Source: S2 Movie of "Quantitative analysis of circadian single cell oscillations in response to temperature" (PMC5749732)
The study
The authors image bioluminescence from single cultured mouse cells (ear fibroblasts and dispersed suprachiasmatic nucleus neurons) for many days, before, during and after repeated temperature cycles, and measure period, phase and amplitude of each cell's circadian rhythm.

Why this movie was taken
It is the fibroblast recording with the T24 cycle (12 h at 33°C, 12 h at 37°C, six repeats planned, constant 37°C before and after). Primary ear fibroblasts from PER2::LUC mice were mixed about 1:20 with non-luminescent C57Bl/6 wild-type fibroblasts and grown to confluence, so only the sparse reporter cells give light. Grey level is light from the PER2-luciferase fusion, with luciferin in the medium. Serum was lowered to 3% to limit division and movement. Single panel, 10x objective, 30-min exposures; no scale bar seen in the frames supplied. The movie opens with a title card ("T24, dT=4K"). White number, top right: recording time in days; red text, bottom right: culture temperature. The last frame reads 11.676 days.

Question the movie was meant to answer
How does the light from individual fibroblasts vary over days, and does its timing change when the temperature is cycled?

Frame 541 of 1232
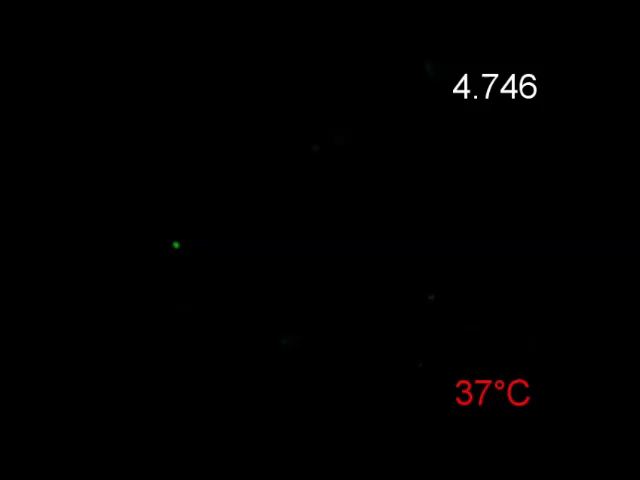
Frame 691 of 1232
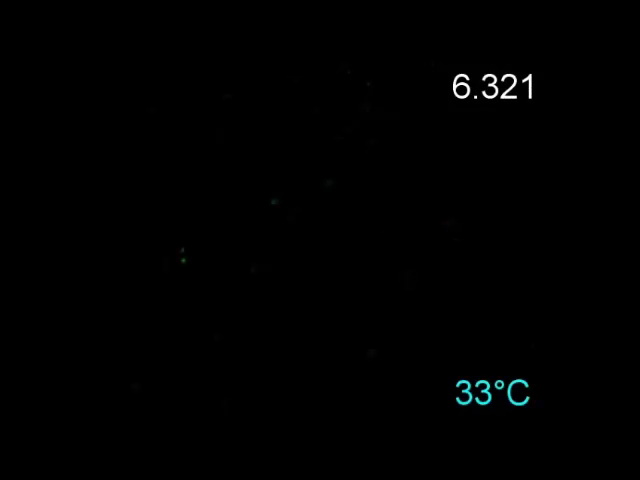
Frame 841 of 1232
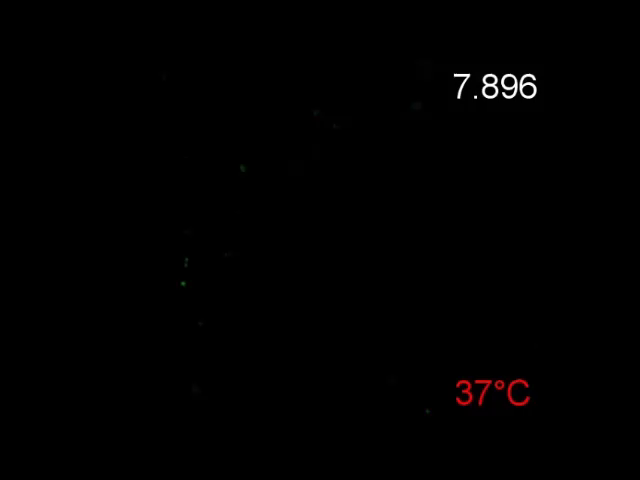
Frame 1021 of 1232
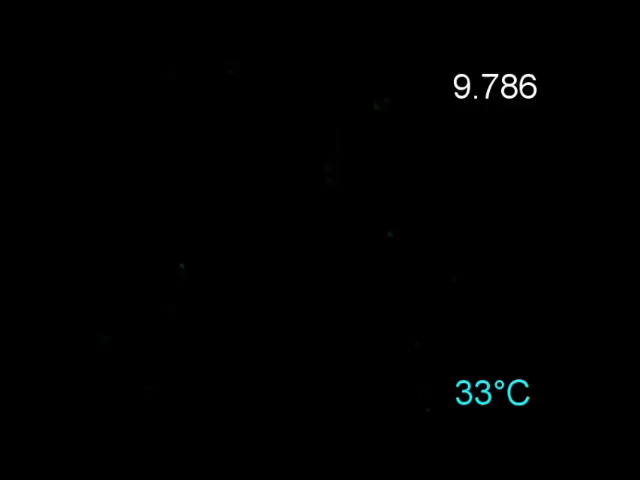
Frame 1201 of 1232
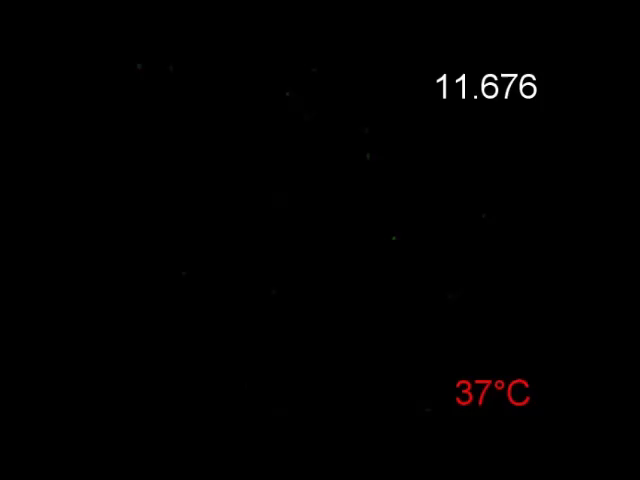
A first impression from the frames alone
Many fibroblasts brighten together at constant 37°C after the last cold phase, with no new temperature cue. Seen: the field is nearly dark at 10.269 days. Several separate cells are weakly lit at 10.605, the pair and an upper cell are bright at 10.962, and light is low again at 11.676. The next cooling would have fallen near 10.5, and none came. Knowledge: fibroblast clocks couple weakly, so a shared rise needs a shared earlier cue. Inference: the cycles probably left the clocks loosely aligned (entrainment or a reset by the last steps), and the light is not simply driven by temperature. Only one clear cycle is available and compression hides faint light.

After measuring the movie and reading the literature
Skin cells brighten together after temperature cycles stop
In one dish, 22 of 31 measured light spots from mouse fibroblasts peaked within the same 0.8 days after temperature cycling had stopped, as loosely aligned body clocks might, but the cause is untested and such persistence was already known.

The tests that would settle the cause cannot be run here: there is no constant-37°C dish, no one-step dish and no raw trace. The authors' own tracking of 16 T24 cells found no significant clustering after release. What follows is therefore a real sight with an untested cause.

Fibroblast clocks run with little or no coupling, so a dish brightens as a whole only while something has recently set its cells to similar times. The first reader saw many cells brighten together after the last cold phase and inferred clock alignment.

The rise is there. The last warming is at 9.98 d and no labelled step follows. Detectable spots go from 1 at 10.10-10.38 d to 12 at 10.70-11.02 d and back to 4 by 11.3-11.65 d, at thresholds from 6 to 40. Of 31 spots, 22 peak between 10.4 and 11.2 d. The same selection before cycling puts 50-58% into its best 0.8 d, against 74% here, so the excess is moderate. Compression refreshes at 10.42 and 11.05 d sharpen the event without creating it, because bright cells cross them smoothly. Some cells begin a second rise before the file ends at 11.99 d.

A loosely aligned free run fits best. Pooled peak times have R 0.05 before cycling, 0.35-0.39 during and 0.44 after, and 1 of 1 other fibroblast movies shows shared peaks after release, damping. Against this, the gain over before depends on the window (p 0.025, 0.062, 0.131), total light had shared humps before cycling, and only 6 of 120 spots peak both in the last cycle and after it.

Firm entrainment is not supported. Shared peaks seem to slide from 0.32 d after warming to 0.09 d before it, and 0.21 d before at release. That drift is itself weak: its six-cycle interval includes zero, only 17 of 25 single-spot intervals are shorter than the imposed cycle, and it fades at the strictest peak criterion. Late peaks also lie about half a cycle from the paper's T24 phases, a conflict I cannot resolve from compressed video.

The paper states the principle for T20 and calls its cells partially entrained. Sládek and Sumová showed that two temperature cycles restart fibroblast rhythms that outlast them by 3-4 days. Observation confirmed, interpretation partly supported, principle known, low interest.

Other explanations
1. Reset by the last few steps rather than entrainment over six cycles: about 35%, as one form of the lead. For: tightest windows are late, R 0.56-0.57 at 8.8-11.0 d. Against: R is 0.53-0.54 at 4.0-6.2 d too. Needs a one-step dish.
2. Residual alignment from the opening medium change: about 15%. For: humps in total light before cycling. Against: pooled per-cell peaks before cycling are near random.
3. Direct effect of temperature on the luciferase: under 5%. Against: no labelled step near the rise; authors saw no immediate change at steps. Slow effects not excluded.
4. Codec refresh making faint cells appear and vanish together: about 5% as whole cause, certain as a contributor. For: refreshes at 10.416 and 11.046 bracket the faint rise. Against: bright cells cross smoothly, thresholds to 40 agree, R at 0.63 d is 0.18, p 0.55.
5. Focus, gain or medium change: about 5%. Against: peaks are spread over about a day, dish sealed, gain fixed. No constant-temperature control.
6. Chance overlap of independent clocks in a small sample: about 10%. For: paper's non-significant T24 After and 50-58% concentration before cycling. Against: S1 repeat.

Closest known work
Nearest opened besides the source: PMC3792033, Sládek & Sumová 2013 (passages). Two 12 h:12 h cycles of 2.5°C restart damped rat fibroblast rhythms, which persist at least 3-4 days at constant temperature; one 12-h pulse does not. Same: shared fibroblast rhythm outlasting temperature cycles. Different: whole-dish Bmal1-dLuc, rat, two cycles; here single spots, PER2::LUC, mouse, six cycles.
PMC5749732, source (opened): persistence claimed for T20; T24 After not significant.
PMC12341955, model (passages): temperature cycles synchronise a simulated cell population, and the ensemble rhythm damps when temperature is fixed again.
PMC3315561 (passages): single PER2::LUC fibroblasts show no detectable coupling; population rhythms damp by desynchronisation. No temperature cycles.
PMC3168500 (abstract only, not opened): a heat-shock pulse synchronises fibroblast Per2 rhythms.
What is left as new: nothing in principle; only that the T24 field shows a shared rise where the paper's 16 tracked cells gave no significant clustering.

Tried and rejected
Whole-frame brightness without masking: the cyan label adds green. Codec refresh as sole cause: refresh-preserving null and R at 0.63 d. 'Only one clear cycle': a second rise begins. Secure gain in synchrony over before: p 0.025, 0.062, 0.131. S1 period after release: fit ran to the search edge (1.196 d), not used. S1 second-peak timing from the window table fell at the window edge, so it is read from the plotted count. Spot-count maxima for the cycles at 4.75 and 9.97 d fell at window edges. Drift as a finding: downgraded after the single-spot intervals and prominence sweep. Pooled peaks are not independent when a spot contributes several, and spots are fixed places, so moving cells can enter or leave. Raw OSF data not reachable.

